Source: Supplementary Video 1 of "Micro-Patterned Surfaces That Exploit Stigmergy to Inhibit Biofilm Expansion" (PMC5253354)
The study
The authors grow bacterial biofilms in the narrow space between gellan-gum nutrient medium and a thin slab of PDMS (silicone). One half of the slab carries parallel micro-fabricated furrows lying across the direction of biofilm expansion; the other half is smooth. They study how furrow size relates to the active spread of biofilms.

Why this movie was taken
To watch cells at the biofilm's leading edge on each surface. The species is Pseudomonas aeruginosa (strain PAK), which moves here by twitching motility, using type IV pili. Label-free phase-contrast; no fluorescent marker. Left panel: furrow side, where the phase-bright vertical bands are the furrows (5 µm wide, 1 µm deep, 10 µm apart). Right panel: smooth side of the corresponding template. The clock at top right (min:s) runs from 00:00 to 33:16. The caption gives one frame every 2 s over 2000 s, but 500 frames over this clock means about 4 s per frame in this file. Scale bar 20 µm.

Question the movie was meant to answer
How do the cells and the leading edge of the biofilm move on the furrowed surface, and how on the smooth one?

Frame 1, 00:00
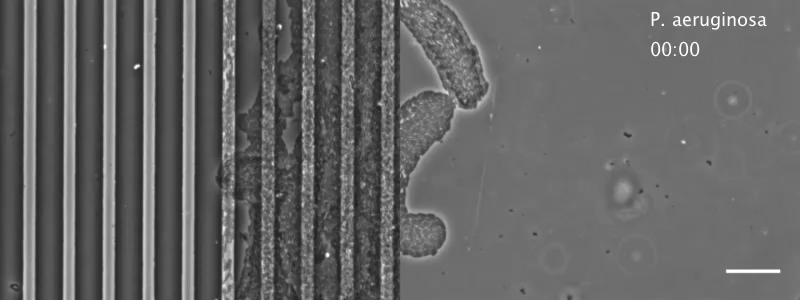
Pseudomonas aeruginosa is spreading here as an interstitial biofilm, squeezed between gellan medium and silicone. Its rod-shaped cells twitch: type IV pili extend from the poles, grip a surface and retract, dragging the cell forward. In earlier work on such biofilms, leading cells formed rafts that forged furrows in the soft medium, which then steered their followers, while extracellular DNA helped align cells, keep traffic moving and probably glue rafts together (PMC4306409). This experiment imposes ready-made furrows across the direction of expansion, each roughly one cell-width deep, to ask whether topography can redirect that motion.

On the smooth side, cells lead as three compact, blunt-tipped rafts, about 15 µm wide. The upper one's tip almost touches the middle one; bare medium separates the lower. No clear isolated cells precede them; the specks in the close-up are probably debris. On the furrowed side, cells fill the rear furrows along their visible length, giving them a granular texture, and the foremost colonised furrow holds scattered cells well beyond the one raft reaching it. The ridge behind it is only partly covered, so occupation probably spreads along furrows faster than across ridges. The furrows further ahead look empty. A single frame cannot show speed or direction, so whether the furrows guide or trap the cells remains open.

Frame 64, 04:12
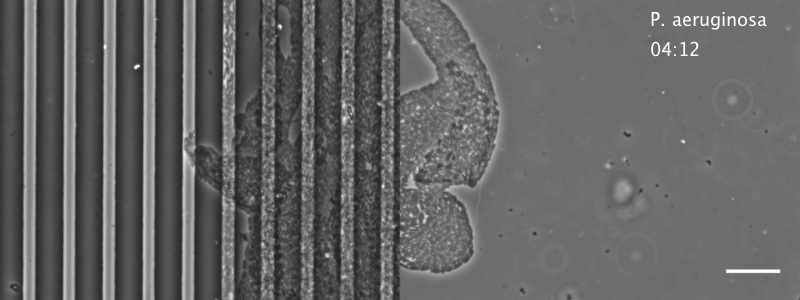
The cells advance on both surfaces by moving as cohesive groups. On the smooth side, the upper raft drives sideways into the middle one, its tip travelling nearly 30 µm in about four minutes while the outermost front gains only a few micrometres. They join within the first minute and become one broad lobe. A darker, mottled zone marks the junction, where cells are probably overlapping or riding over one another before mixing. The lower raft roughly doubles its width and now touches this lobe. That expansion is too fast for division alone, so cells must be streaming in from behind, pulled by pili and perhaps also pushed by followers.

On the furrowed side, a single narrow raft crosses the next ridge, its tip gaining about 11 µm, and the first few cells have just reached the empty furrow. Furrows therefore do not completely trap the population. Cells have not yet visibly spread along the new furrow, so guidance there remains untested.

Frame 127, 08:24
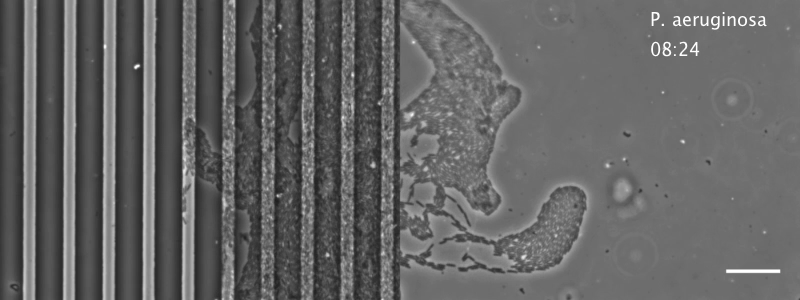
On the furrowed side, guidance is now visible. After crossing the ridge, the cells turn roughly 90° and stream along the new furrow, filling about 50 µm in one direction in just over two minutes, whereas the ridge crossing made only about 11 µm in four. A few loose cells later go the other way, so the furrow sets the axis and the raft's angled approach probably biases the direction. The next ridge stays bare. The walls probably keep the rods aligned so that pilus pulls add up along the furrow.

On the smooth side, the lower raft separates from the lobe it had touched, advances about 35 µm, then curves sideways. Its tip stays packed while the rear thins into chains, one or two cells wide, around widening gaps. Supply is not keeping pace, which weakens my suggestion that followers push; pilus traction within the raft, with cell-cell cohesion, fits better. The upper lobe also opens gaps behind while two small, dense buds emerge from its edge.

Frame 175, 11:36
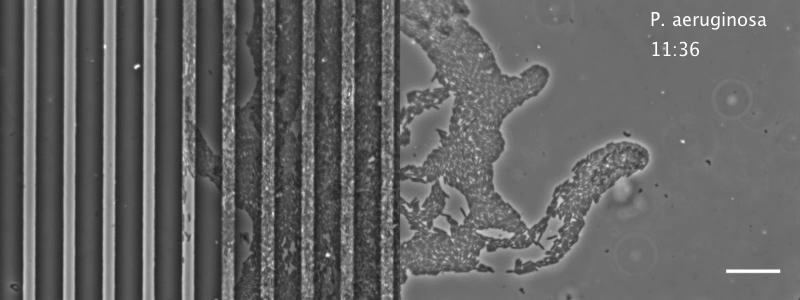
On the smooth side, the leading raft keeps pulling itself forward while its supply is nearly cut. Its rear chains break into short clusters, yet its tip still advances steadily, about 30 µm in three minutes, as the body stretches and gaps open inside it. This strengthens the case for pilus traction within the raft over pushing from behind. Supply then recovers: the lower bud of the main lobe extends into the raft's wake and joins its tail at about 10:30, losing its dense mottling, so its stacked cells have probably spread into a single layer. Fresh cells also refill the wake from the rear, as expected if it carries a trail of ploughed gel or extracellular DNA, neither visible here. The upper bud grows outward about 14 µm.

On the furrowed side, the front gains no new furrow. The arm of the foremost furrow that filled first stays packed, and the furrow behind it grows denser, while only a few stragglers continue the opposite way. The ridge ahead stays bare although packed cells line its edge, so a shortage of cells alone does not explain the lack of a new crossing.

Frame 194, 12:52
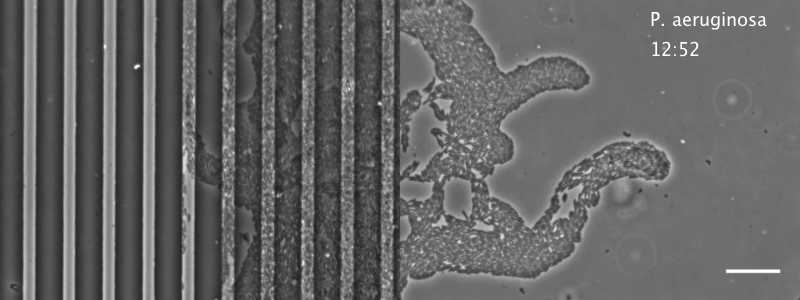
On the smooth side, followers now stream up the leading raft's wake and rebuild its supply. The packed column advances about 30 µm in just over a minute, mostly between 12:00 and 12:28, closing the gap and turning with the old path. Such rapid reuse of occupied ground supports the idea of a trail of ploughed gel or extracellular DNA. The raft's tip, still joined through a thin, repeatedly broken rear, gains only about 8 µm, so resupply has not sped it up and pilus traction within the raft still fits best.

The upper bud accelerates, growing about 15 µm, while the bridge between lobes stretches into narrow strands, probably because cells leave it faster than they arrive. A lone cell in the opening gap makes almost no net progress, suggesting that sustained advance depends on neighbours.

On the furrowed side, cells still shuffle along the foremost furrow without invading the next ridge, so that barrier persists.

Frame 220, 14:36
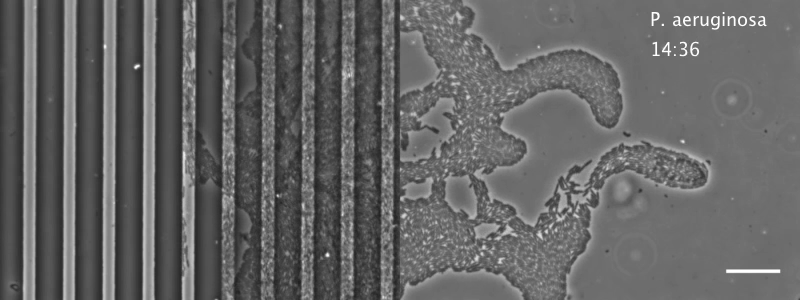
On the smooth side, the supply stream abandons the old path. The follower column that I said was rebuilding the leading raft's supply now builds a broad new lobe on bare medium, which leaves the field by about 14:20. The wake thins to scattered short clusters. Any trail there is therefore only a weak guide, and a packed group can readily break new ground. The raft, almost disconnected, still advances steadily, about 14 µm in 104 s, while its body lengthens behind a tip that stays densely mottled, probably because cells there still overlap. This again favours traction within the raft.

The upper bud grows over 20 µm and bends roughly 90° toward the raft without touching it. Its outer flank probably outpaces its inner one; attraction cannot be excluded. The middle bud gains about 5 µm.

On the furrowed side, the ridge-crossing bridge thins and cells in the foremost furrow become sparser, individually visible and mostly aligned with its walls. No cells invade the next ridge, consistent with dwindling supply.

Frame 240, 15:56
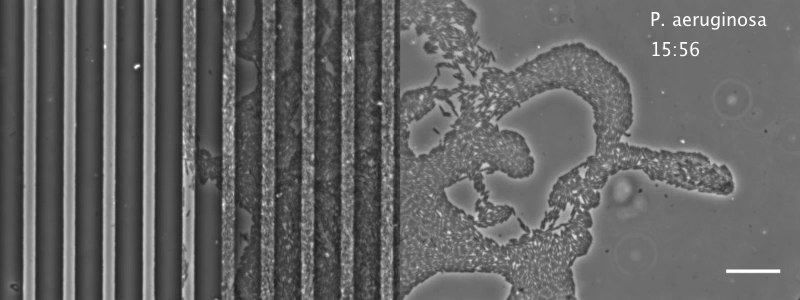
On the smooth side, separate streams link into a network. The upper arm keeps bending, grows about 10 µm and joins the leading raft's tail between about 15:28 and 15:44, enclosing bare medium. Meanwhile followers from the lower lobe thicken the broken wake, so my view that the supply stream had abandoned it holds only temporarily. The raft now has two feeders, yet its tip gains only about 10 µm over the interval and does not speed up after the join, again favouring traction within the raft. The arm's base loosens into separate rods and open gaps, so cells probably leave it faster than they arrive, while fresh cells fill the rear of the lower lobes. Two rods stranded in a gap by 14:48 part company: one touches the neighbouring sheet and joins it by 15:00, while the other then barely moves, fitting dependence on neighbours.

On the furrowed side, cells pack one arm of the foremost furrow, while the other holds only a few rods, mostly along its wall. One of these travels several micrometres with no close neighbours at about 15:00–15:20, then stops in mid-furrow. Sustained contact with a wall probably lets single cells move. The next ridge remains uncolonised.

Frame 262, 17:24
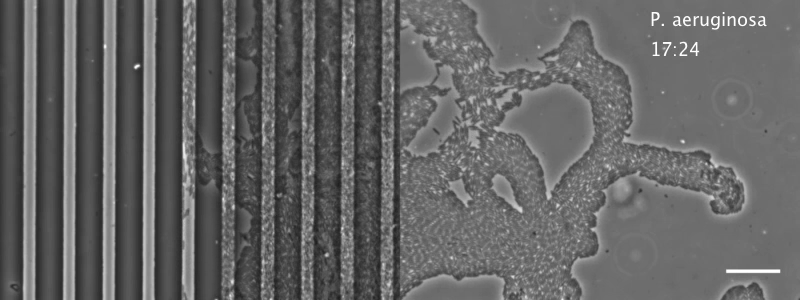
On the smooth side, branches keep fusing and the network's open spaces fill in. The middle bud, which had barely grown, now elongates by about 15 µm, curves toward the lower lobe and merges with it between about 17:08 and 17:24, pinching off a small pocket of bare medium. Cells from the lower lobe meanwhile flood the broken wake, making it a continuous packed sheet by about 16:56. Fully resupplied, the leading raft's body becomes smoother and denser, yet its tip gains only several micrometres and hooks sideways. Its darker, mottled head suggests cells are piling up as they turn, so supply alone does not set tip speed.

The bent arm sends a new bud about 9 µm outward from its outer flank while its base thins to a loose strand, so cells probably still leave faster than they arrive. The isolated cell in the gap remains almost stationary.

On the furrowed side, the two arms of the foremost furrow stay unevenly filled. In the sparse one, a rod or pair hugging the wall glides about 8 µm in some 20 s around 17:00, while a rod lying free in mid-furrow hardly moves. Contact with a wall may therefore substitute for contact with neighbours. The next ridge stays bare.

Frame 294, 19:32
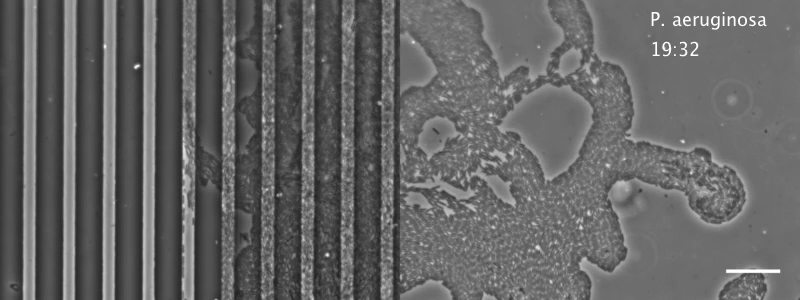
On the smooth side, the leading raft stalls and its cells pile up instead of advancing. Within about a minute the hooked tip rounds into a mottled bulb, growing from roughly 12 to nearly 20 µm across, while its outermost edge hardly moves. Followers probably arrive faster than the head can move, and turned, overlapping cells may pull against one another. Strong supply without progress suggests that aligned traction matters more than cell number; locally stiffer gel could also contribute.

Advance shifts to other groups. The outward bud leaves the field at about 18:48–19:12, hollowing its base into a thin ring, while the lower flank gains about 10 µm. The bridge to the arm splits and its outer strand breaks, supporting outflow exceeding supply. Fresh cells repack the column behind, yet tears open in the lower sheet. The isolated cell still barely moves.

On the furrowed side, the arm of the foremost furrow that had thinned repacks along its length by about 18:36. In the other arm a small cluster moves about 8 µm from the crossing and then stops, leaving mainly wall-hugging rods beyond it. The next ridge remains uncolonised.

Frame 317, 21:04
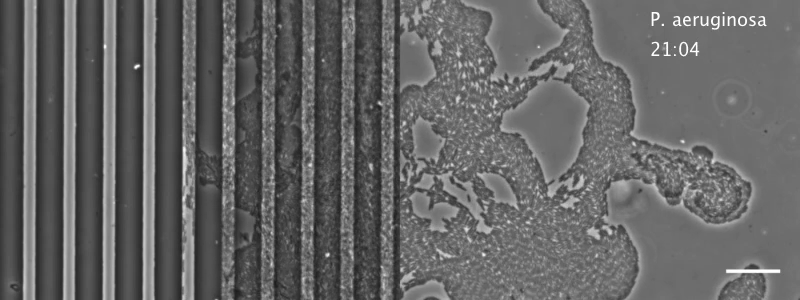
On the smooth side, the leading raft's jam spreads backward. The dark, mottled packing moves from the bulb through the stalk until it nearly reaches the stalk's base, while the tip gains only about 2 µm in 92 s. Cells probably keep entering behind a head that cannot move, overlapping or stacking; small bulges along the flanks suggest they are being diverted sideways.

The lower lobe instead broadens into one rounded front, gaining about 5 µm and filling the notch in its edge. From about 20:16, tears open between it and the raft's column, so cells there are probably drawn apart toward different groups. The arm's ring-shaped base opens as the bridge stays loose. Between 20:04 and 20:16, the isolated cell disappears into the surrounding sheet; the edge had closed in on it, so neighbours probably reached it rather than it escaping alone.

On the furrowed side, traffic stays lopsided. One arm of the foremost furrow remains packed, while in the other the small cluster stays parked a short way from the crossing, with only a few rods beyond it. The crossing bridge remains narrow and the next ridge bare.

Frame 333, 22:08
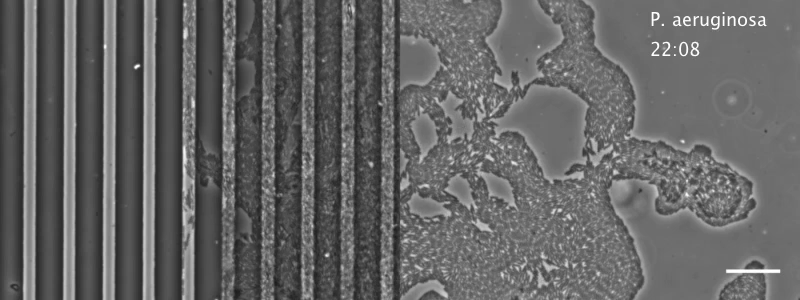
On the smooth side, the population redistributes, opening gaps in one sheet while closing them in another. From about 21:24, the packed junction between the upper and lower lobes loosens into separate rods and chains around widening holes, and the strand leading to the bent arm breaks down to a thin chain. Nearby tears in the lower sheet shrink, and that lobe fills the notch in its edge and gains a few micrometres. Cells are probably being drawn apart toward different groups faster than the junction is refilled, though pilus traction within each group is inferred.

The jam begins to spread sideways rather than clearing. The feeding column thins and opens gaps by 22:08, and flatter rims widen around the stalk and head, but their cores stay densely mottled. A flank bulge grows about 4 µm, while the tip gains only about 2 µm. Cells are probably leaving the stacked core for the rim, which would fit overcrowding as a cause of the stall.

On the furrowed side, cells keep shuffling along the foremost furrow; the crossing bridge stays narrow and the next ridge bare.

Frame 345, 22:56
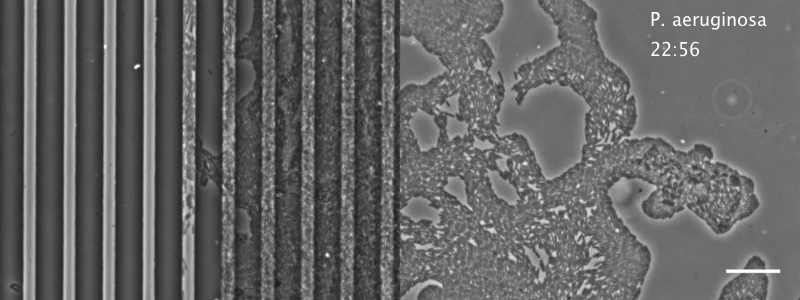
On the smooth side, the lower lobe refills the raft's feeding column while its own sheet thins. Cells align toward the column's base and close the loose gaps there, while new holes open and shift through the lobe interior. That lobe's front still gains about 3 µm, so cells probably leave toward both the front and the raft faster than they are replaced.

The raft's core stays darkly mottled as supply returns, so its cells probably still overlap. Its head becomes angular and one corner pushes out about 3 µm, so it is no longer fully stalled, though traction and pressure from followers cannot be separated here.

The thin strand to the bent arm snaps at about 22:40–22:48, leaving the arm a ragged free end but still joined to the raft. As its cells loosen, the arm probably drains without its old feeder.

On the furrowed side, cells thin in the arm of the foremost furrow that filled first, and the other arm still holds few; the next ridge stays bare.

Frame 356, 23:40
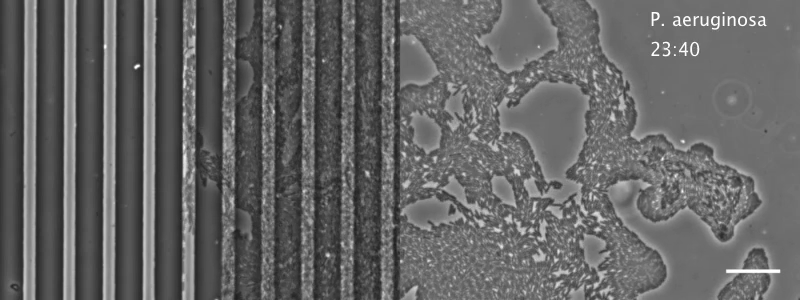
On the smooth side, the lower lobe stops refilling the raft's feeding column, which tears open again. From about 23:12, gaps form along its base and join into a band of loose rods. The strand bordering the enclosed bare space is left as a thin bridge, then breaks between 23:32 and 23:40. Cells behind repack into a dense sheet, while the lobe's front gains about 6 µm, so cells probably stay with that front rather than turning into the column. The front remains linked to the raft by a loosened strip.

The bent arm's free end reaches back about 6 µm and appears to rejoin the upper lobe by 23:40, so my forecast that the arm would drain without a feeder looks premature. Reconnection suggests these breaks are reversible. The raft's head keeps its mottled packing, yet one corner pushes out another 3 µm or so.

On the furrowed side, traffic reverses direction. A compact group enters the long-sparse arm of the foremost furrow from about 23:16 and fills roughly its nearest 20 µm by 23:40, while the first arm stays thin. The furrow sets the axis, but which way the cells go can change. The bridge stays narrow and the next ridge bare.

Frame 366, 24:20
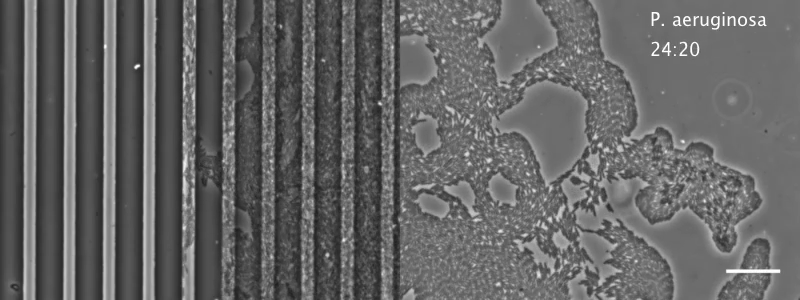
On the smooth side, the lower lobe and the raft's feeding column come apart. The loosened strip between them breaks into clusters and single rods, until by about 24:00–24:08 bare medium separates the lobe's front from the column's base, crossed mainly by thin chains. The front still gains about 3 µm, fitting my idea that its cells stay with it rather than turning into the column. The raft now depends mostly on the bent arm, whose link to the upper lobe persists.

Column cells also reach back across the gap: a small tongue at 23:48 becomes a one-cell-wide chain that touches the main sheet by about 24:20, restoring the bridge that had just snapped. End-to-end adhesion and pilus grip probably hold it. Despite weak supply, the raft's lower tip extends about 4 µm, again favouring local traction, although relief of stacked cells could contribute. Behind, the upper junction repacks.

On the furrowed side, the group in the second arm of the foremost furrow keeps advancing as a packed front, several micrometres in 40 s, with gaps opening behind it, much like a raft confined to a lane. The crossing bridge remains narrow and the next ridge bare.

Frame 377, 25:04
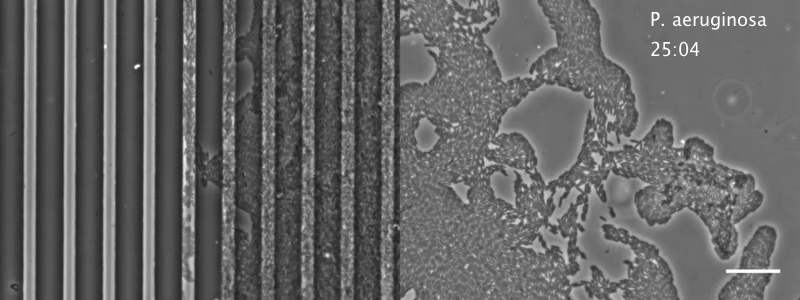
On the smooth side, the main sheet restores the raft's supply by rebuilding its newest bridge. The one-cell-wide chain bordering the enclosed bare space recruits rods and by 24:56–25:04 is a band several cells wide, its cells mostly aligned along it. An existing contact probably gives followers something to grip and align against, so a single chain can seed a new stream. Meanwhile the old links to the lower lobe thin and retract, leaving wider bare medium, and a small cluster stranded there from about 24:40 makes little progress, again fitting dependence on neighbours.

Holes in the sheet behind shrink, but the bent arm loosens where it meets the raft, so cells are being rerouted rather than supply rising everywhere. The raft's lower tip gains about 3 µm and a flank bud about 4 µm, continuing its slow sideways release. A separate raft near the field's lower edge advances about 5 µm.

On the furrowed side, the packed group in the second arm of the foremost furrow meets scattered rods ahead of it, and the occupied stretch extends by about 13 µm. It thus gains ground partly by absorbing cells already there. The next ridge stays bare.

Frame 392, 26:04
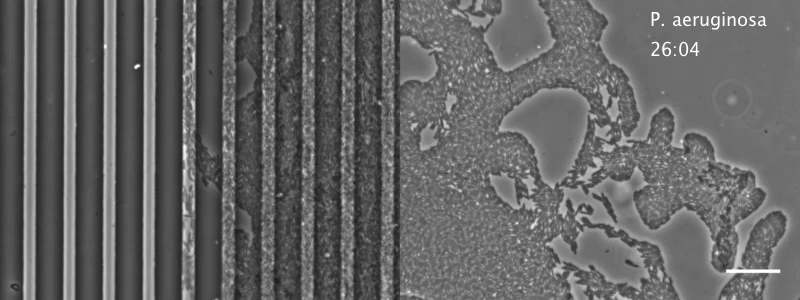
On the smooth side, a cell-cell contact alone does not secure a supply line. A chain reaching down from the raft's feeding column picks up the stranded cluster by about 25:12 and joins the lower lobe's tongue by 25:24–25:36. It gains no followers, lets go of the column by 25:44, and lies free of both groups by 26:04. So my idea that a single chain can seed a new stream holds only sometimes, probably when packed cells stand ready behind it. The lobe's tongue meanwhile thins while reaching about 8 µm back toward the main sheet. The rebuilt bridge breaks briefly, rejoins by 25:44–25:52, then loosens again as cells move into the column.

The raft's stalk smooths as its mottling recedes; its lower tip and one flank bud each gain about 4 µm, consistent with stacked cells spreading outward. The separate lower raft advances about 7 µm.

On the furrowed side, the packed group creeps only about 4 µm further along the second arm while gaps and slanted single rods appear behind it, so its followers are probably too few to fill the lane. The next ridge stays bare.

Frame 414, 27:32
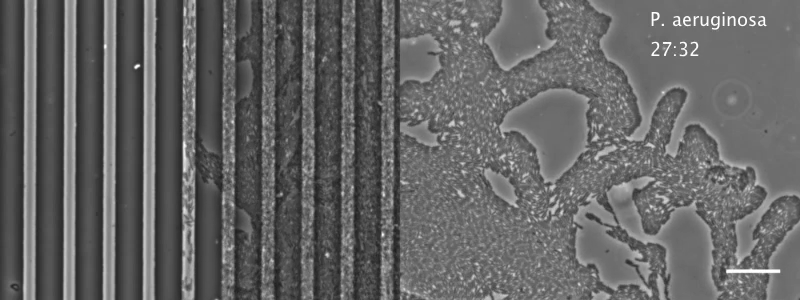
On the smooth side, packed cells from the main sheet rebuild the raft's supply line, this time on a large scale. The sheet first closes its own tears while the bridge is still a broken contact. Then, between about 26:48 and 27:04, rods flood across and make a band roughly 10 µm wide, with cells largely aligned along it. This supports my view that a fragile contact becomes a stream when packed cells stand ready behind it. The bent arm repacks too, so this time supply rises on both routes.

The raft's upper flank bud grows about 9 µm at a steady pace, before and after the bridge fills, even as its base is nearly torn off around 26:48. Traction within the bud explains that better than pressure from followers. The raft's lower tip meets and fuses with the base of the separate lower raft by about 27:08, so two independent advances become one network. The stranded cluster hardly moves, again fitting dependence on neighbours.

On the furrowed side, the packed group runs out of view along the second arm by about 26:40, leaving isolated rods and wide gaps behind it; the next ridge stays bare.

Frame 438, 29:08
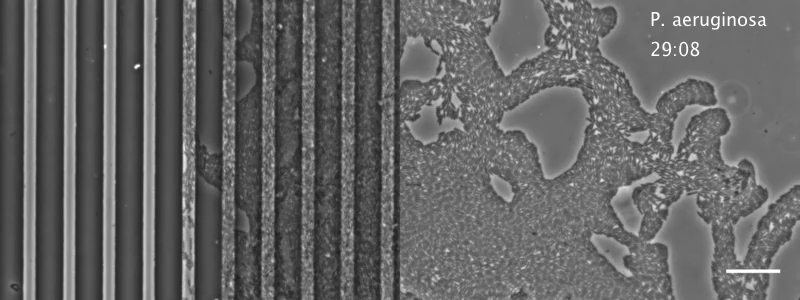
On the smooth side, the main sheet advances as a broad front and retakes the ground where the thin links had failed. Its packed edge moves about 15 µm into the bare space, mostly after 28:20. It reaches a short, nearly motionless chain and merges with the lower lobe's tongue by 29:08, again fitting dependence on neighbours.

Meanwhile the raft's sideways release accelerates. Its upper flank bud bends about 90° and its tip travels roughly 13 µm, while the neighbouring bud grows about 10 µm toward it, nearly closing a pocket. Their shared base loosens into separate rods around gaps, so cells probably leave for the buds faster than followers arrive, favouring traction within the buds. Dark mottling persists at the raft's head, whose outer edge hardly moves, but covers less area, as expected if stacked cells spread. The bent arm also loosens.

On the furrowed side, cells keep shuffling along the foremost furrow; the next ridge stays bare.

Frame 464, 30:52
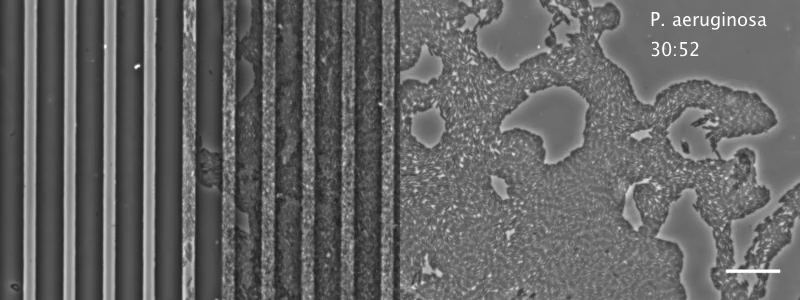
On the smooth side, two buds fuse and their cells switch supply lines. The tips meet by 29:24, enclosing bare medium, and the joint head then advances about 17 µm, faster after 30:16. Meanwhile the lower bud's base tears away from the raft until only a one-cell-wide chain remains at 30:52, so the head is now fed through the upper bud. Its acceleration coincides with both this detachment and repacking of the arm behind, so released drag from the raft and fresh followers, whether pushing or adding traction, cannot be separated. Two or three rods left in the pocket from about 30:00 barely move, again fitting dependence on neighbours.

The raft's body repacks and its dark mottling shrinks to one corner, yet its outer edge stays nearly still. Cells in the main sheet close an old tear, and the front gains about 6 µm.

On the furrowed side, supply through the crossing recovers. Cells pack the bridge and the near part of the foremost furrow's second arm, and from about 30:28 a new dense front moves along it. The next ridge stays bare.

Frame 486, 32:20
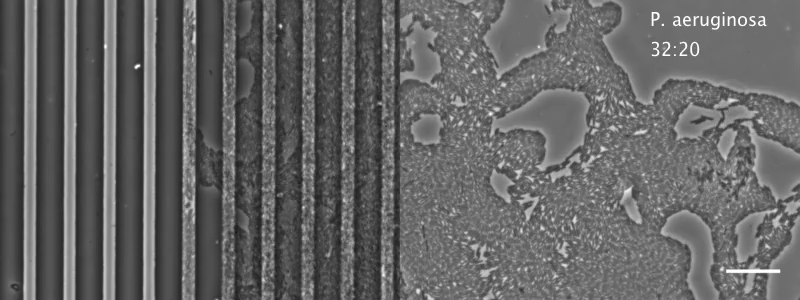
On the smooth side, the main sheet keeps feeding the raft, and cells pile up there again. The raft's body packs tightly by about 31:20. Dark mottling then spreads from one corner back into the body by 32:04–32:20, so its earlier shrinkage was temporary. This time the corner also pushes out about 8 µm, mostly after 31:52, and meets loose chains trailing from the joint head. Pile-up can therefore accompany advance; pressure from followers and renewed traction cannot be separated.

The joint head travels about 8 µm in under a minute and leaves the field at about 31:36. Its inner base breaks into rods and thin chains behind it, probably because cells leave faster than they are replaced. Rods stranded in the pocket barely move. The raft, already joined to the lower raft at its base, touches it again along the flank by 32:20, enclosing bare medium, while tears open in the main sheet farther back.

On the furrowed side, the new dense front sweeps about 20 µm along the second arm in under a minute and a half, packing it almost to the edge of view by 32:20. Unlike the earlier group, it stays continuous behind its tip, as expected with better supply. The next ridge stays bare.

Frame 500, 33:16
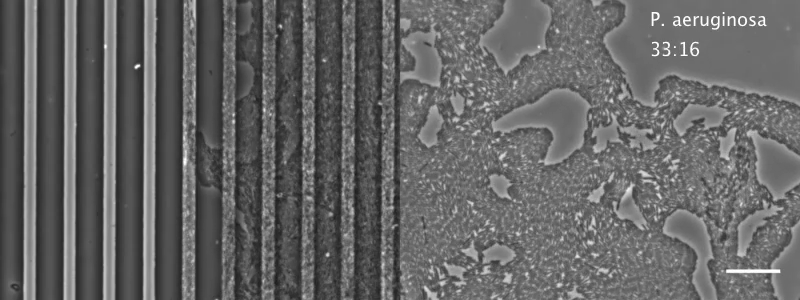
On the smooth side, the main sheet shifts its cells toward the raft as a collective, and the tears travel with it. Gaps below the enclosed bare space widen by 32:40, then migrate about 8 µm toward the arm's junction while packed rods close the ground behind them. A moving tear probably marks where leading cells outrun followers. One pocket beside a bright point stays put and widens, perhaps pinned by an obstacle.

Dark mottling spreads down the raft toward its base junction with the separate lower raft, where gaps fill. Stacked cells are probably being redistributed there. The joint head's base also repacks, so its breakup was temporary, while a rod stranded in the pocket barely moves.

On the furrowed side, cells appear to cover a small bare patch on a ridge behind the front, and both arms of the foremost furrow are packed, but the next ridge stays bare. In 33 minutes, this front gained one furrow and filled it one arm at a time, whereas smooth-side rafts repeatedly branched, fused and left the field: furrows steer cells sideways and hold back advance across them.

